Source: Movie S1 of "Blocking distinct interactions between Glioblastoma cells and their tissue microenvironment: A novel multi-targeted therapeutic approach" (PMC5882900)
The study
The authors culture cells from human glioblastoma patients, either as floating clusters of tumour-initiating cells or as adherent differentiated cells. They test two drugs, Disulfiram (used to interfere with cell-substrate adhesion through NF-κB) and Carbenoxolone (a gap junction blocker), alone and combined.

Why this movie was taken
It is the control of a set of four (vehicle, Disulfiram, Carbenoxolone, both). It shows G40-Dif cells, the adherent differentiated population from patient line G40, with no drug; the file is labelled vehicle, and the supplement calls the cells untreated. The single panel is greyscale transmitted light, phase-contrast in appearance, with no fluorescent marker. Images were taken every 10 min for 48 h (288 frames) on an Olympus CK40 microscope with a digital camera. No clock or scale bar is visible in the first and last frames.

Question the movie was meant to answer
Without drug, what do the shape, spreading and attachment of these cells look like over 48 h, as a baseline for the treated cultures?

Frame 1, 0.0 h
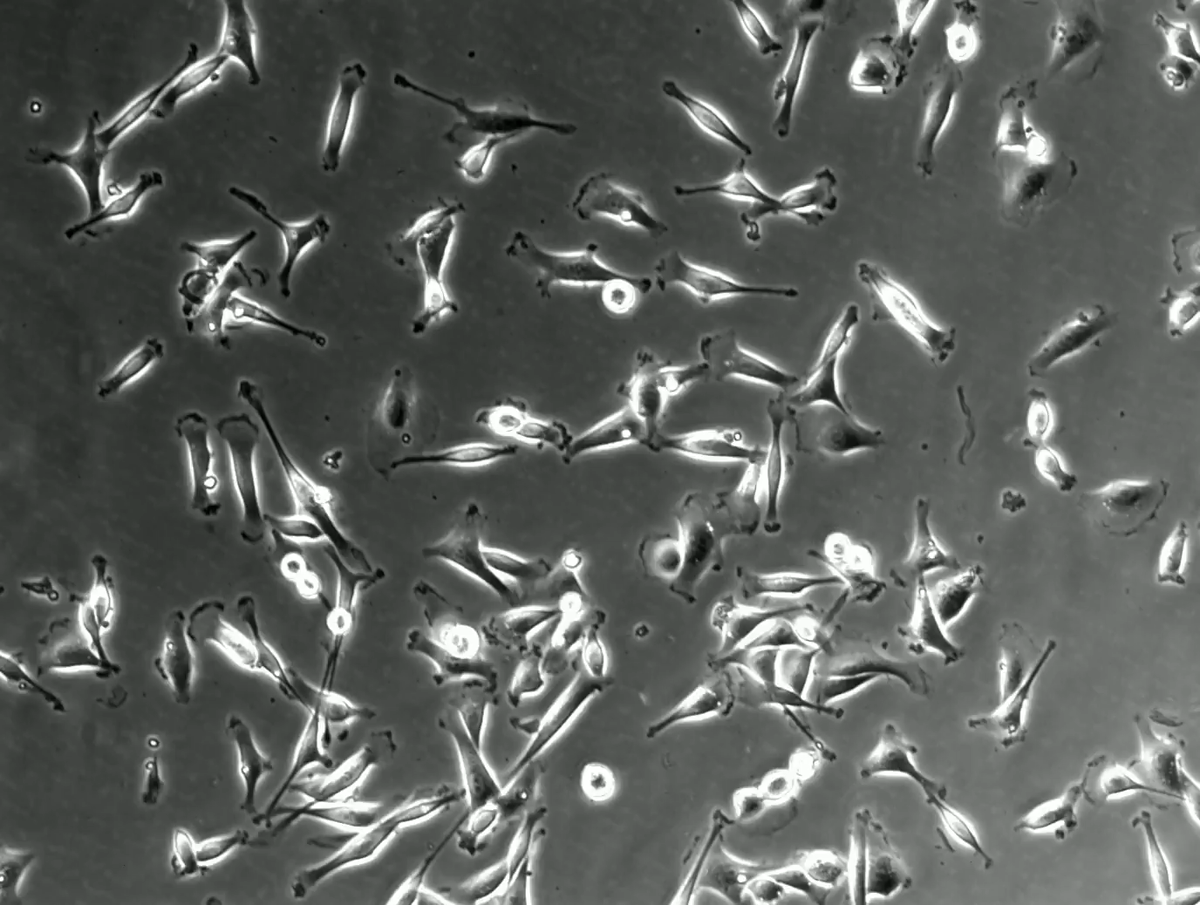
These are patient-derived glioblastoma cells in their adherent, differentiated state, gripping the dish rather than floating as clusters. Such cells generally hold on through integrin adhesions tied to actin: polymerisation pushes thin lamellae outward, while myosin contraction pulls the cell body along and releases the rear. Where cells touch, connexin gap junctions can couple them, although phase contrast cannot show coupling. The treated cultures test these two dependencies, with Disulfiram used against substrate adhesion through NF-κB and Carbenoxolone against gap junctions. This untreated culture shows what the cells do when neither is disturbed.

At the start most cells are attached and polarised. Many are spindles or three-pointed cells drawn out between flared, ruffled tips, a shape that implies tension between adhesions at opposite ends and is typical of mesenchymal-type migration. A few spread into broad, thin sheets, so the population is mixed. The culture is subconfluent: single cells have open substrate around them, while others overlap in loose groups, so free movement and contact are both possible. A minority are round and strongly refractile, meaning thick and weakly spread. The isolated one with a dark central patch, and some of the pairs, may be dividing, but loosely attached or dying cells look similar; respreading or persistent rounding would help separate these.

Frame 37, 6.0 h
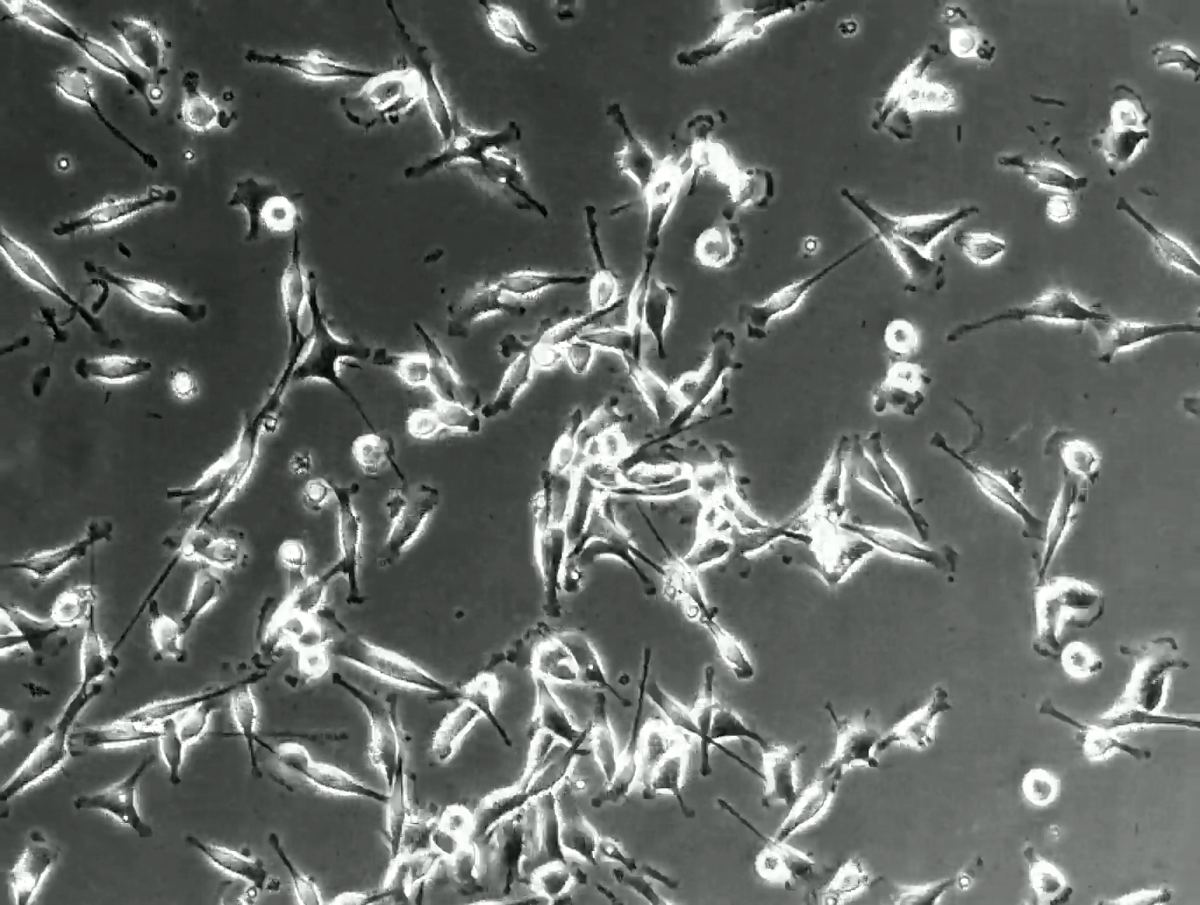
Over these six hours the attached cells keep crawling and reshuffling, and some divide. The isolated round cell seen at the start stays single to 0.3 h, becomes two touching round cells at 0.5 h, and by 1.0–1.2 h its daughters have flattened and moved apart. A second round cell, above the centre, does the same at 0.5 h. Both had open substrate around them, so this is mitotic rounding and cytokinesis, with reattachment in about half an hour.

The layout of single cells and groups changes almost completely from hour to hour while a thread of debris on the dish stays put, so it is the cells that move, not the field. Loose clusters gather, break up and re-form elsewhere, so contacts are transient and the cells grip the dish without staying fixed to it.

Thin, straight processes several cell bodies long come and go within about an hour. They are probably trailing tails still held by rear adhesions, or exploratory extensions; membrane tubes linking cells are possible but unproven here. Broad, flat sheets have become scarce, and cells are mostly narrow spindles, suggesting more contractile, elongated migration. Round, refractile cells are commoner than in the first hour. Mitosis accounts for some, but one small round body on the right, present from about 2 h, neither divides nor spreads, so not every round cell is mitotic.

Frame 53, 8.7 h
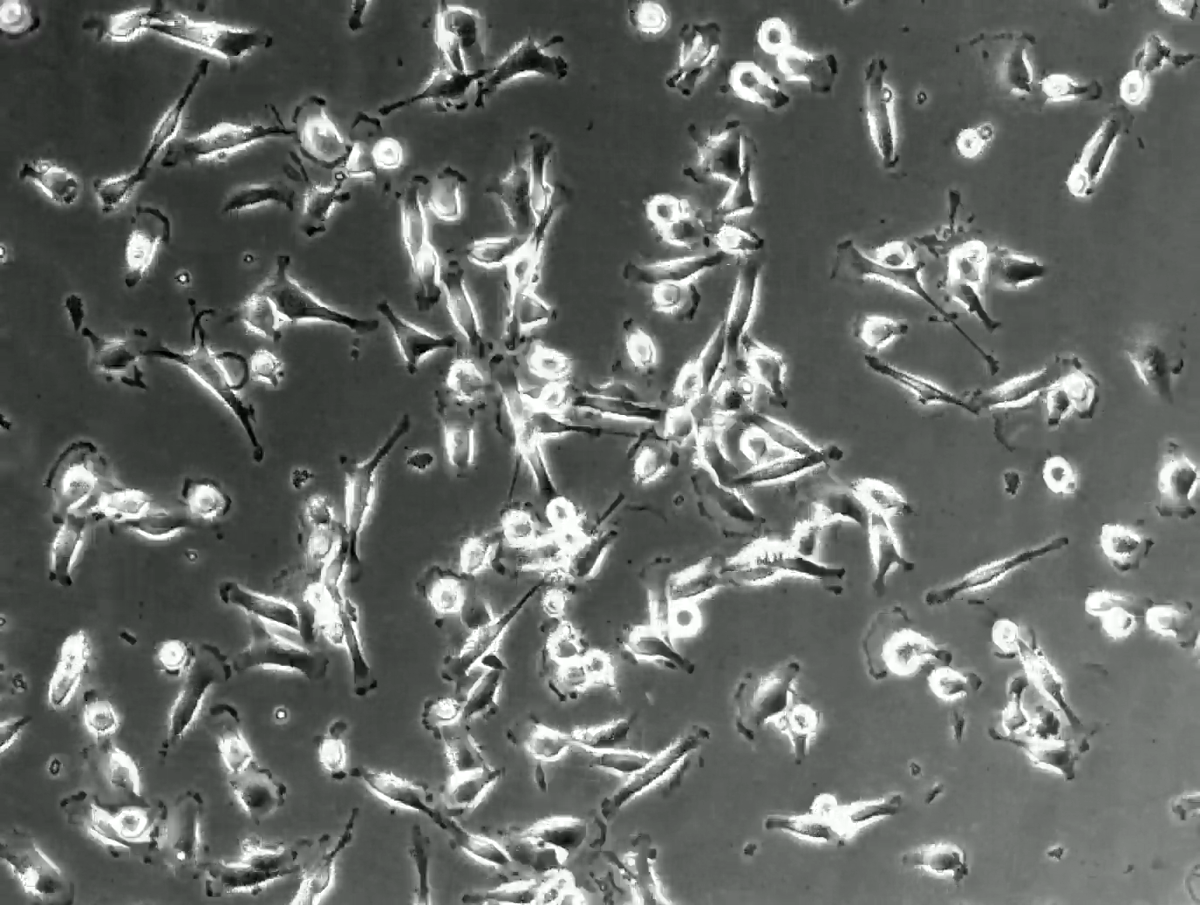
The culture keeps crawling, but by 8.7 h many cells have pulled in. Long spindles and needle-like processes, still common around 7 h, are fewer, and more cells are short and thick, often with a bright body behind a narrow, curved lamella. Probably rear adhesions are releasing and actomyosin tension is shortening the cells while actin still pushes out a front. Rounded cells did not rise steadily: their number stays low until about 8.4 h and then more than doubles within ten minutes, across the field. So many cells rounding together is better explained by a brief shared contraction than by mitosis.

Division runs alongside it. In open space at the upper left, a cell rounds by 6.2 h, becomes a close pair at 6.9 h, and its daughters spread apart by 7.4 h. At the lower right, a round cell single from 7.4 h is paired at 8.0 h and spreading again by 8.4 h. The central group gathers and aligns, then loosens into smaller groups with open substrate between them, again showing that contacts are temporary. Because this culture is untreated, rounding and retraction alone cannot be read as a drug effect.

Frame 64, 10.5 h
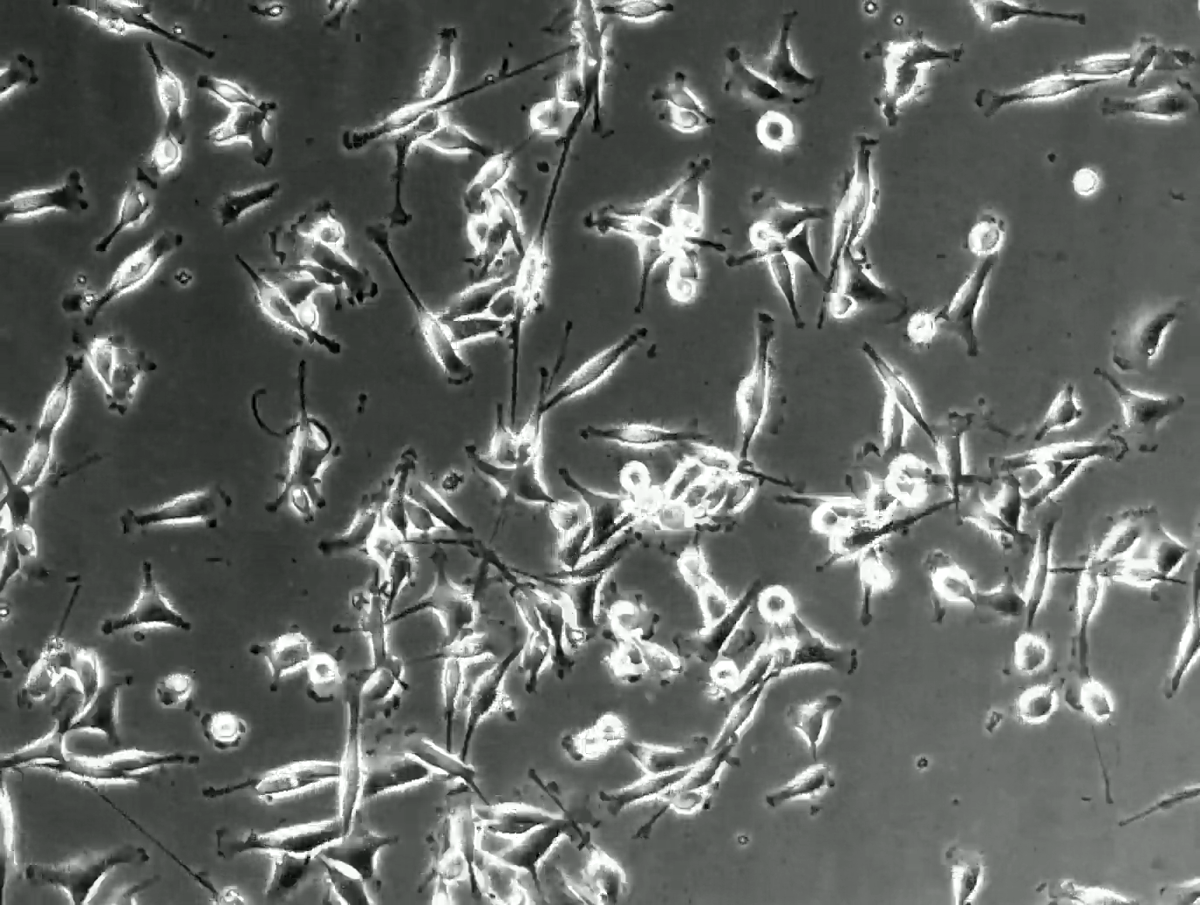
The culture recovers from the retraction at 8.7 h: within about 20 minutes, short, thick cells across the field stretch back into spindles and three-pointed shapes. Most had therefore kept their grip, and the rounding was a passing contraction rather than progressive loss of adhesion. Recovery this quick and widespread hints at a shared trigger, perhaps a brief temperature or handling change, but the movie does not show one. One round cell near the upper edge has a different reason to be round: single to 8.9 h, it becomes a close pair at 9.0 h and its daughters start to spread by 9.2 h, so it divided.

Cells then keep moving and overlap in a looser central network. From about 9.7 h a thin strand runs between the upper and central groups; bent at first, by 10.5 h it is longer and nearly straight, so it is probably under tension. It could be a stretched tail or a cell-cell bridge, and phase contrast cannot show whether the cells are coupled. Rounded cells remain, several in the central clump. The isolated round body on the right is the small one present since about 2 h. It is only about three-quarters as wide as the cells that round up to divide, and it has neither divided nor spread in over eight hours, so it is more likely arrested, weakly attached or dying than mitotic.

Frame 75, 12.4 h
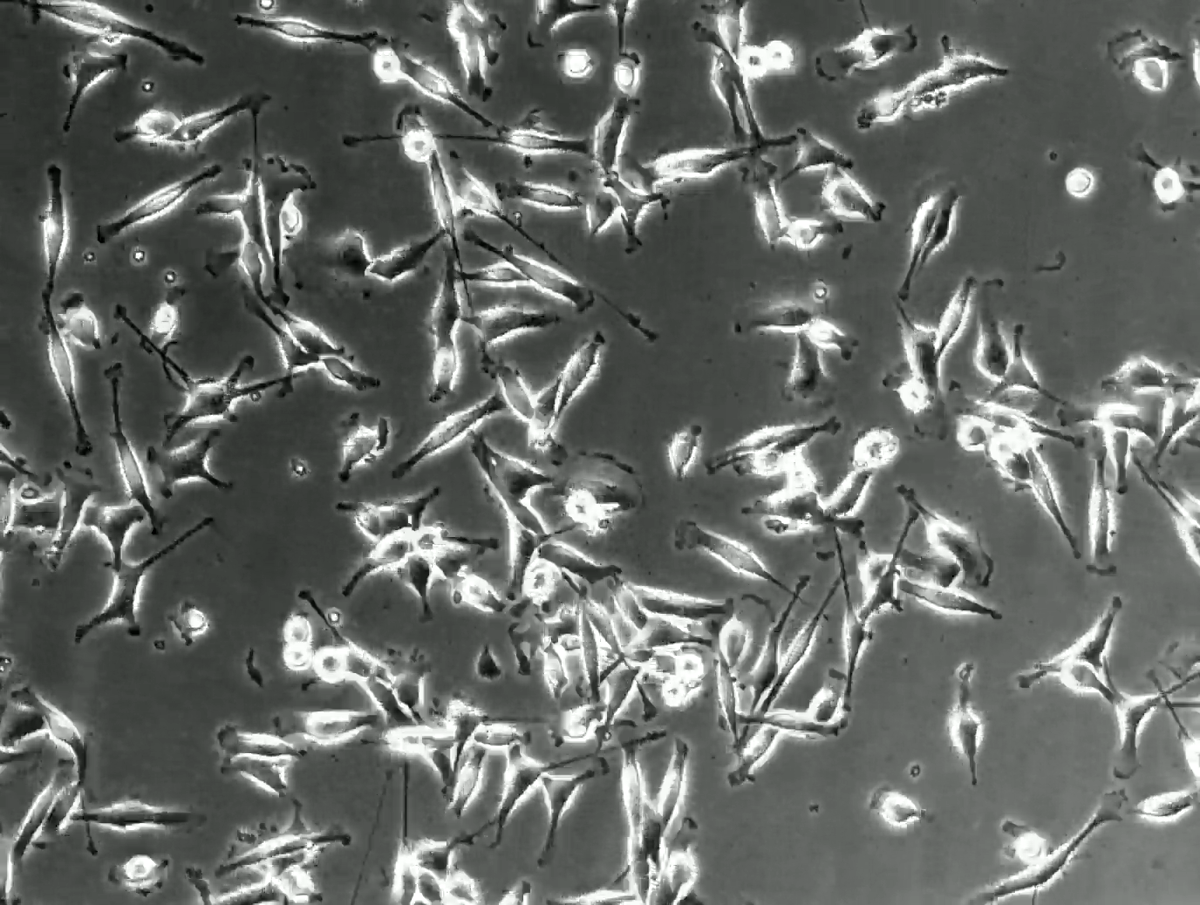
The cells stay attached and motile as spindles and three-pointed shapes, with no repeat of the field-wide retraction, which supports reading that episode as transient. Some are also dividing. A round cell near the upper edge is single from 10.4 h, broadens at about 12.0 h and is a clear pair by 12.4 h, so it spends well over an hour rounded before cytokinesis. In open space at the lower left, two round cells sit side by side from 11.7 h. The upper one becomes two smaller touching cells at 12.2 h while its neighbour stays single and no other cell arrives, which is division rather than gathering. The small isolated round body on the right remains unchanged, making ordinary mitosis very unlikely.

The strand stays straight as it thins, then no longer spans the gap by 11.7 h. It probably broke or released under tension, so this link, whatever its nature, was temporary. The central group loosens, and by 12.4 h a broad, thin sheet lies beneath or beside rounded cells, so spreading continues alongside rounding.

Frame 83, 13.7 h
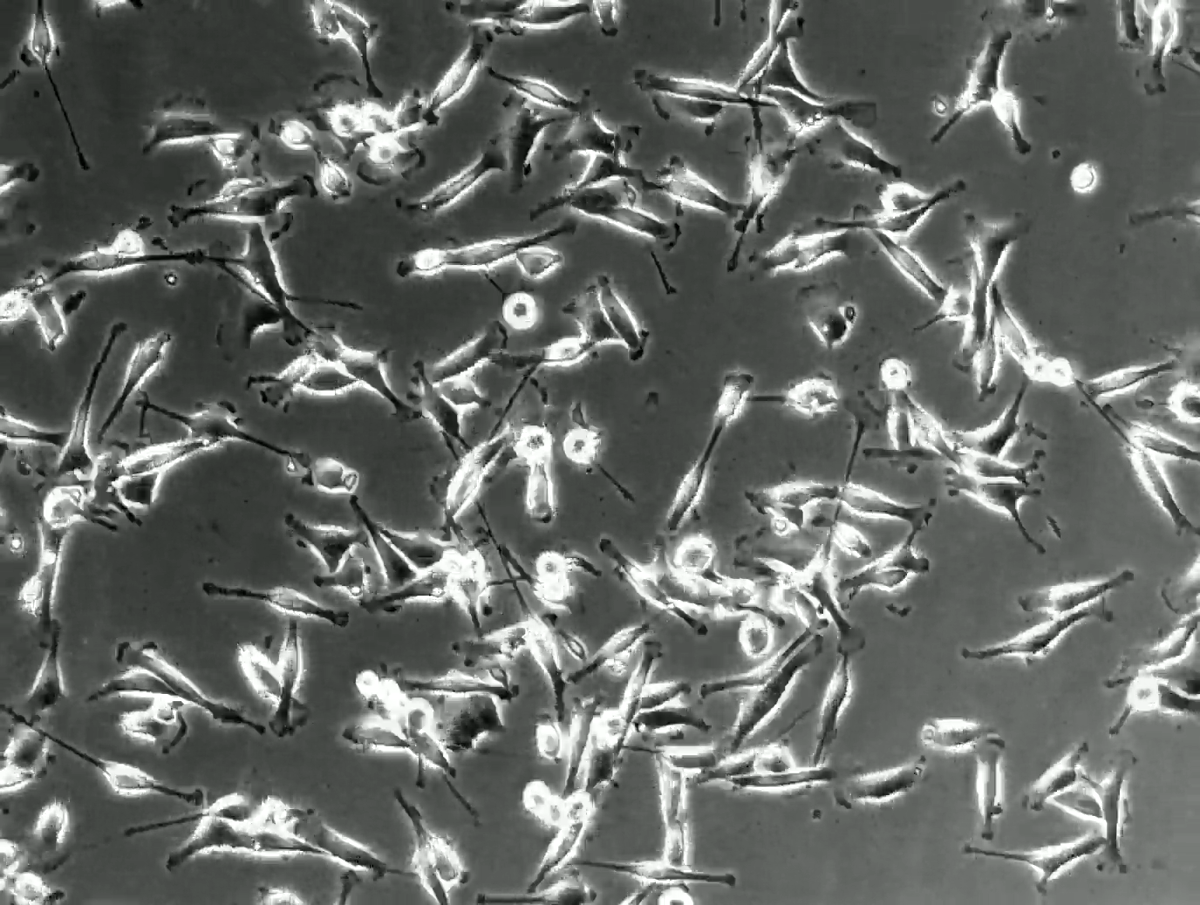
The culture keeps dispersing and regrouping without losing its grip. The crowded central group breaks up as spindles crawl away, opening bare substrate in its middle, while cells gather into looser clumps around it. The broad sheet seen at 12.4 h is gone by 12.9 h, yet its rounded neighbours remain, so that flattening was brief.

The close pair near the upper edge persists at 12.5 h and begins to spread at 12.7 h; by 13.0 h only stretched cells lie there, which completes the sequence expected of division. The lower-left pair also flattens from 12.5 h. Two round cells near the centre look like another division when they touch at 13.5 h, but two separate round cells already lie there at 13.2–13.4 h and they are apart again by 13.7 h, so they probably met rather than divided. One of them ends with a long, thin process, probably still anchored while the body has rounded.

A tail on the upper-left cell lasts from 12.9 to 13.7 h, showing that some rear attachments release slowly. The small isolated round body remains unchanged and is probably arrested or dying.

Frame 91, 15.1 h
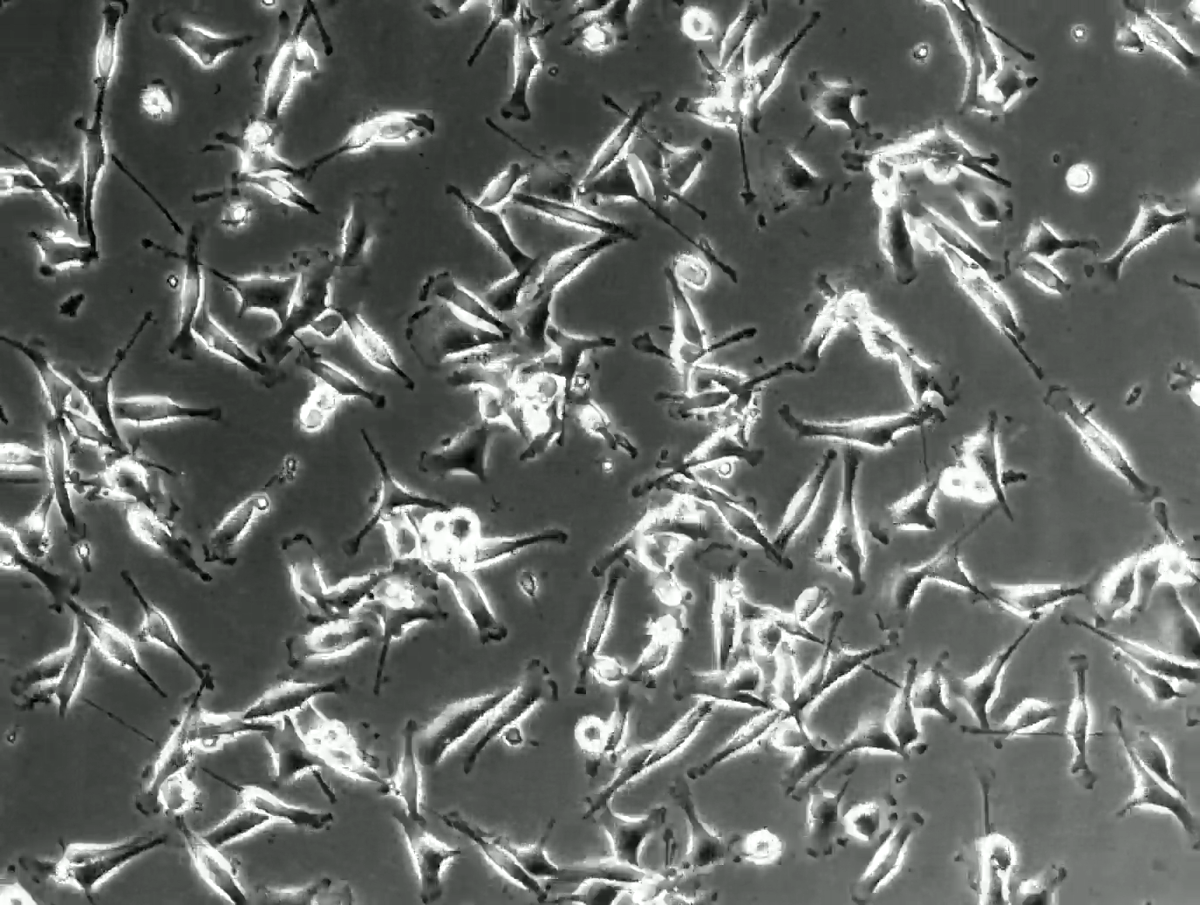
The culture balances brief rounding against continued spreading. Two round cells in the centre, apart at 13.7 h, are touching at 13.9 h and sit in a tight cluster of four by 14.0–14.2 h. A spindle attached beside them at 13.9 h is no longer distinct ten minutes later, so it probably rounded up and joined. The cluster holds until 14.6 h and then loosens among spread cells. A second clump of round cells lies below it at 15.1 h.

Division is clearer in the round cell just above: single from 13.5 to 14.2 h, it becomes a pair at 14.4 h, is still paired at 14.6 h, and stretched cells occupy the site by 14.9 h. A spindle touches it, but this order fits cytokinesis and respreading better than a neighbour arriving.

The upper-left tail lasts until about 14.6 h, so its adhesion held for nearly two hours. The isolated round body remains unchanged, while most cells are still adherent spindles.

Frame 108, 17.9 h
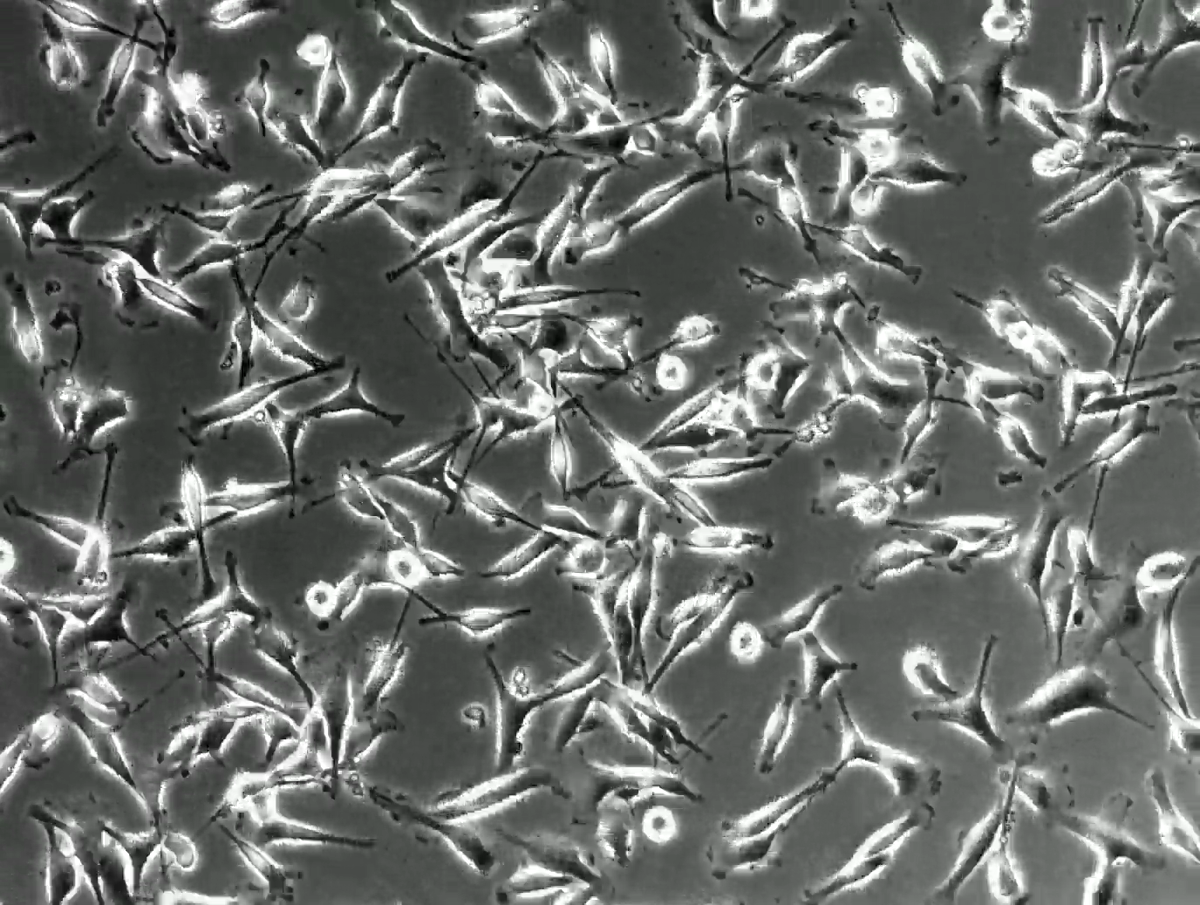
The culture stays adherent and motile, and clumped cells can still recover their grip. The central cluster of round cells is tightest near 15.6 h, shrinks to a few bright bodies by 16.4 h, and spindles occupy its site by 17.4 h. Most members probably respread and crawled off, so this rounding again looks reversible.

A clear division sits below centre: a solitary round cell, single from 14.9 to 15.2 h, is a tight pair from 15.4 h, loses its rounded outline by 15.9 h and is replaced by spread cells by 16.1 h, as expected of cytokinesis followed by rapid reattachment. Pairing alone can mislead, though: farther right, a round cell looks double at 16.7–16.9 h, but a single round body occupies that spot from 17.2 h onward and does not spread.

The small isolated round body persists, and crawling cells reach it from about 16.6 h. A separate round cell lies just above it at 17.4 h and comes into contact by 17.9 h, so the joined bodies are neighbours meeting, not a late division. Spindles now form a looser, wider network around open substrate.

